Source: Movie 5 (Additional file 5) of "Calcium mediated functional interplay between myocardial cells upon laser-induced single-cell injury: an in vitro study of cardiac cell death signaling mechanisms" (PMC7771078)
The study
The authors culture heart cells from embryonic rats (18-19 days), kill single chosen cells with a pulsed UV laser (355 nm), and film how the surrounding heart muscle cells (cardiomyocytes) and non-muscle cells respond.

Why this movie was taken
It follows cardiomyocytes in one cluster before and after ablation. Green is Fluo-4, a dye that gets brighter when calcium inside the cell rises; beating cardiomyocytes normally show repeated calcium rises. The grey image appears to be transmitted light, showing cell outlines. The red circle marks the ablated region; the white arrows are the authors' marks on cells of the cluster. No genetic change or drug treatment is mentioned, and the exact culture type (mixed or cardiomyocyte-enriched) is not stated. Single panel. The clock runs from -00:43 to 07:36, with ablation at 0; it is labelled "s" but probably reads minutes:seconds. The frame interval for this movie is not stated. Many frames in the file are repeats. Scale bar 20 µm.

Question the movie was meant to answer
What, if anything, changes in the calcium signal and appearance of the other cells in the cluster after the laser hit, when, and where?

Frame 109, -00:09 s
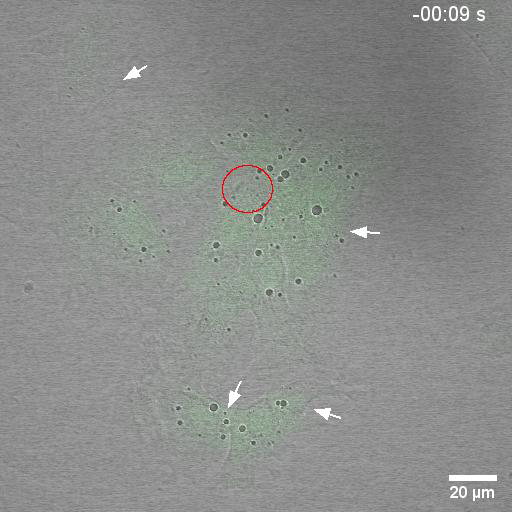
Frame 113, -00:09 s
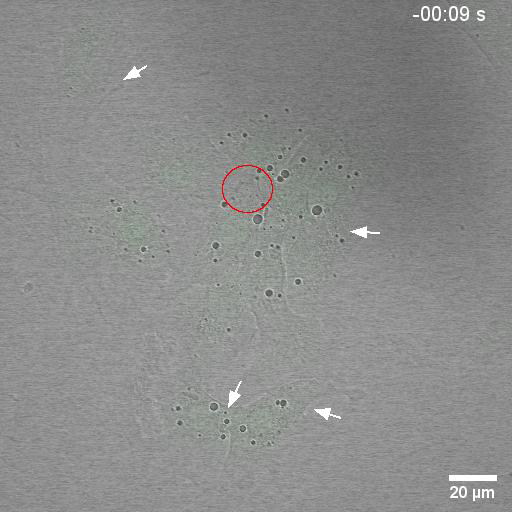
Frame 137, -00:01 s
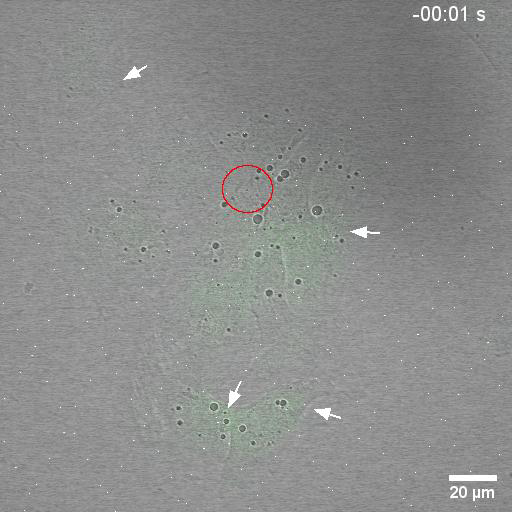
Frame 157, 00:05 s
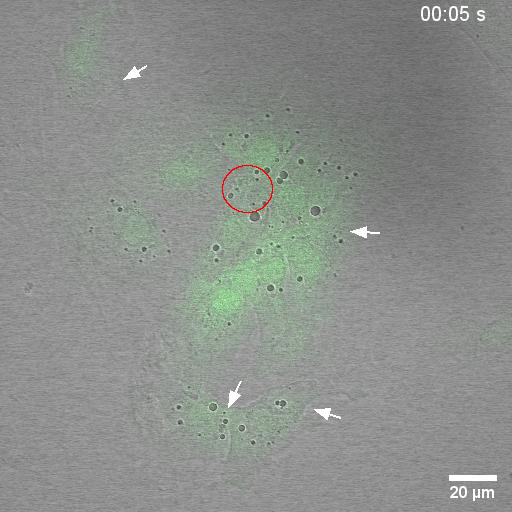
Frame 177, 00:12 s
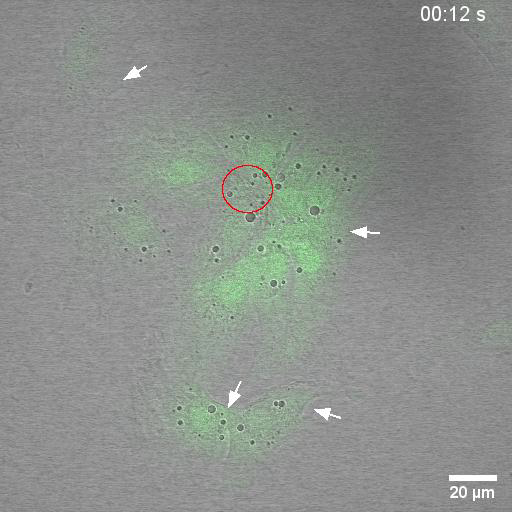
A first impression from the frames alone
Order of responses does not follow distance, suggesting two separate signal routes. The two cells that never shared the beats brighten from about 00:03 and 00:05, at roughly 85-90 and 120 µm from the target (my estimate from the scale bar). The coupled outlying cell lies only about 50 µm away, yet it does not exceed its beat level by 00:12. The far pair, about 100 µm away, brightens only at 00:06-00:08, after the more distant edge cell. One diffusing front acting equally on all cells would not give this order. Inference: a released signal such as ATP gives the non-beating cells a single transient, while beating cells are loaded mainly through contacts. Different receptor sensitivity or basal calcium could also reorder the responses.

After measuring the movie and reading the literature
Some non-beating heart cells respond before nearer neighbours
After one heart cell is killed, two of three non-beating cells in the field show a quick calcium burst before several nearer beating areas climb above their beat level, broadly as expected from the fast non-muscle and slow muscle calcium waves the authors already describe.

What cannot be tested comes first: these files have no cell stain, purinergic block, gap-junction block or flow, so the claim that a released signal such as ATP reaches one class while contacts load the other stays untested.

What is seen: in this one ablation, order does not follow distance. A non-beating cell at 89 µm rises at 2.8 s and one at 121 µm at 4.7 s. A beating cell at 52 µm exceeds its beat plateau only at 14-18 s, and a beating pair near 99 µm at 7.5 s (left) and 10.3 s (right). The inversion is not general. Across 19 pairs with a nearer beating region, the non-beating cell leads in 7 to 11, depending on the criterion. A third non-beating cell, at 122 µm, answers only at 10.3 s and leads in 1-2 of 7. Beating regions are themselves out of order in 3-5 of 20 pairs, so geometry matters too.

"Response" also needs care. From t=0 the measured beating regions stop relaxing and stay near peak-beat level. I infer a lock-up shared through electrical coupling. Only the second rise is late; in the far pair it starts on the left, below the main mass, and moves right, as loading through contacts would.

Other movies help partly. Movie 3's non-myocyte front reaches half-rise at 3.4 s at 90 µm and 5.3 s at 125 µm, close to the two early cells here (3.8 and 5.6 s). Movie 2 is faster, 1.9 and 3.7 s, and the corner cell fits neither. In Movie 4 one outside cell at 61 µm beats one connected cell at 49 µm by about 0.7 s: 1 of 4 other movies, one pair. Movie 1 could not be read. Inverted pairs also occur at 15-18% in the non-myocyte fields, so some disorder needs no second class.

The best reading is still two modes of propagation, at about 70%. Non-beating cells being non-myocytes is inferred from missing beats. One signal with unequal sensitivity, or spread through unseen cells, is not excluded.

Is it new? All seven figures of the source were viewed. It plots about 15-25 µm/s in non-myocytes against 4-9 in myocytes and argues for different mechanisms. Those speeds predict that the orders will cross. What it leaves out is the crossing within one field; it cites Movie 5 only for retraction. Drug-separated gap-junction and ATP routes are known in astrocytes, with the speeds reversed, and reported in endothelium.

Verdict: observation real but small in number; two modes partly supported; messenger unknown; mainly already in the source.

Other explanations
Probabilities overlap; these are not exclusive.
1. One extracellular signal on all cells with different sensitivity or basal calcium: 25%. For: also gives class-dependent delay, and can explain edge against corner cell. Against: directional entry into the far pair and stepwise entry into Movie 4 cell 3. Not excluded.
2. Non-beating cells reached through dim or unloaded cells in contact (contacts, nanotubes, or the membrane-potential spread the authors suggest): 30%. For: path length would explain the 6 s difference at equal distance. Against: no bridging cell visible in green; not excluded.
3. Local geometry alone, one contact-borne wave along winding paths: 15%. For: beating-only inversions 3-5 of 20. Against: the two early non-beating cells share no beats and show no visible contact.
4. Spontaneous transients: under 5%. For: two cells fluctuate before the hit. Against: three rises within 11 s, larger than before.
5. Beat plateau hiding early loading: 10% as a contribution. The outlying cell is flat at 12-13 for about 10 s with noise 0.43, so its second rise is really late, but small early loading elsewhere could be hidden.
6. Display change or bleaching: under 3%; cells change at different times, background flat.

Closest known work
Nearest: PMC7771078 (source, opened in full). Same: fast transient in non-myocytes, slow sustained in myocytes, different mechanisms claimed. Left as new: only that both appear in one field and cross in order for 2 of 3 non-beating cells.
PMC5640625 (opened, passages): astrocytes; persistent response via gap junctions, transient via ATP, separated with drugs. Differs: one cell type, and there the transient wave is the slower (9.3 against 22.6 µm/s), opposite to here.
PMC13738708 (opened, abstract-length text): laser-injured endothelium; first ring blocked by carbenoxolone, farther wave needs ATP. Differs: tissue, one cell type.
PMC7794727 (P2 receptors in cardiac cells) and PMC3629559 (wound wave via gap junctions in fly epidermis): search abstracts only, not opened.

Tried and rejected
Pixel-wise rank correlation of onset with distance (beating 0.46, non-beating 0.75): pixels are not independent, and the 20% threshold misfires at t=0 in the outlying cell. It goes partly against the note, since onset does rise with distance within each class.
Inverted pairs in Movies 2-3 (15% and 18%): these occur in fields of non-myocytes only, so some inversion is expected without two classes; weak noise peaks beyond about 150 µm contribute. Front medians used instead.
Movie 1 ring traces: saturated, beats continue, no per-class onset.
Movie 4 lower cell (65 µm) barely rises above its plateau, so it gives no second order test.
Single onset threshold: replaced by four criteria.

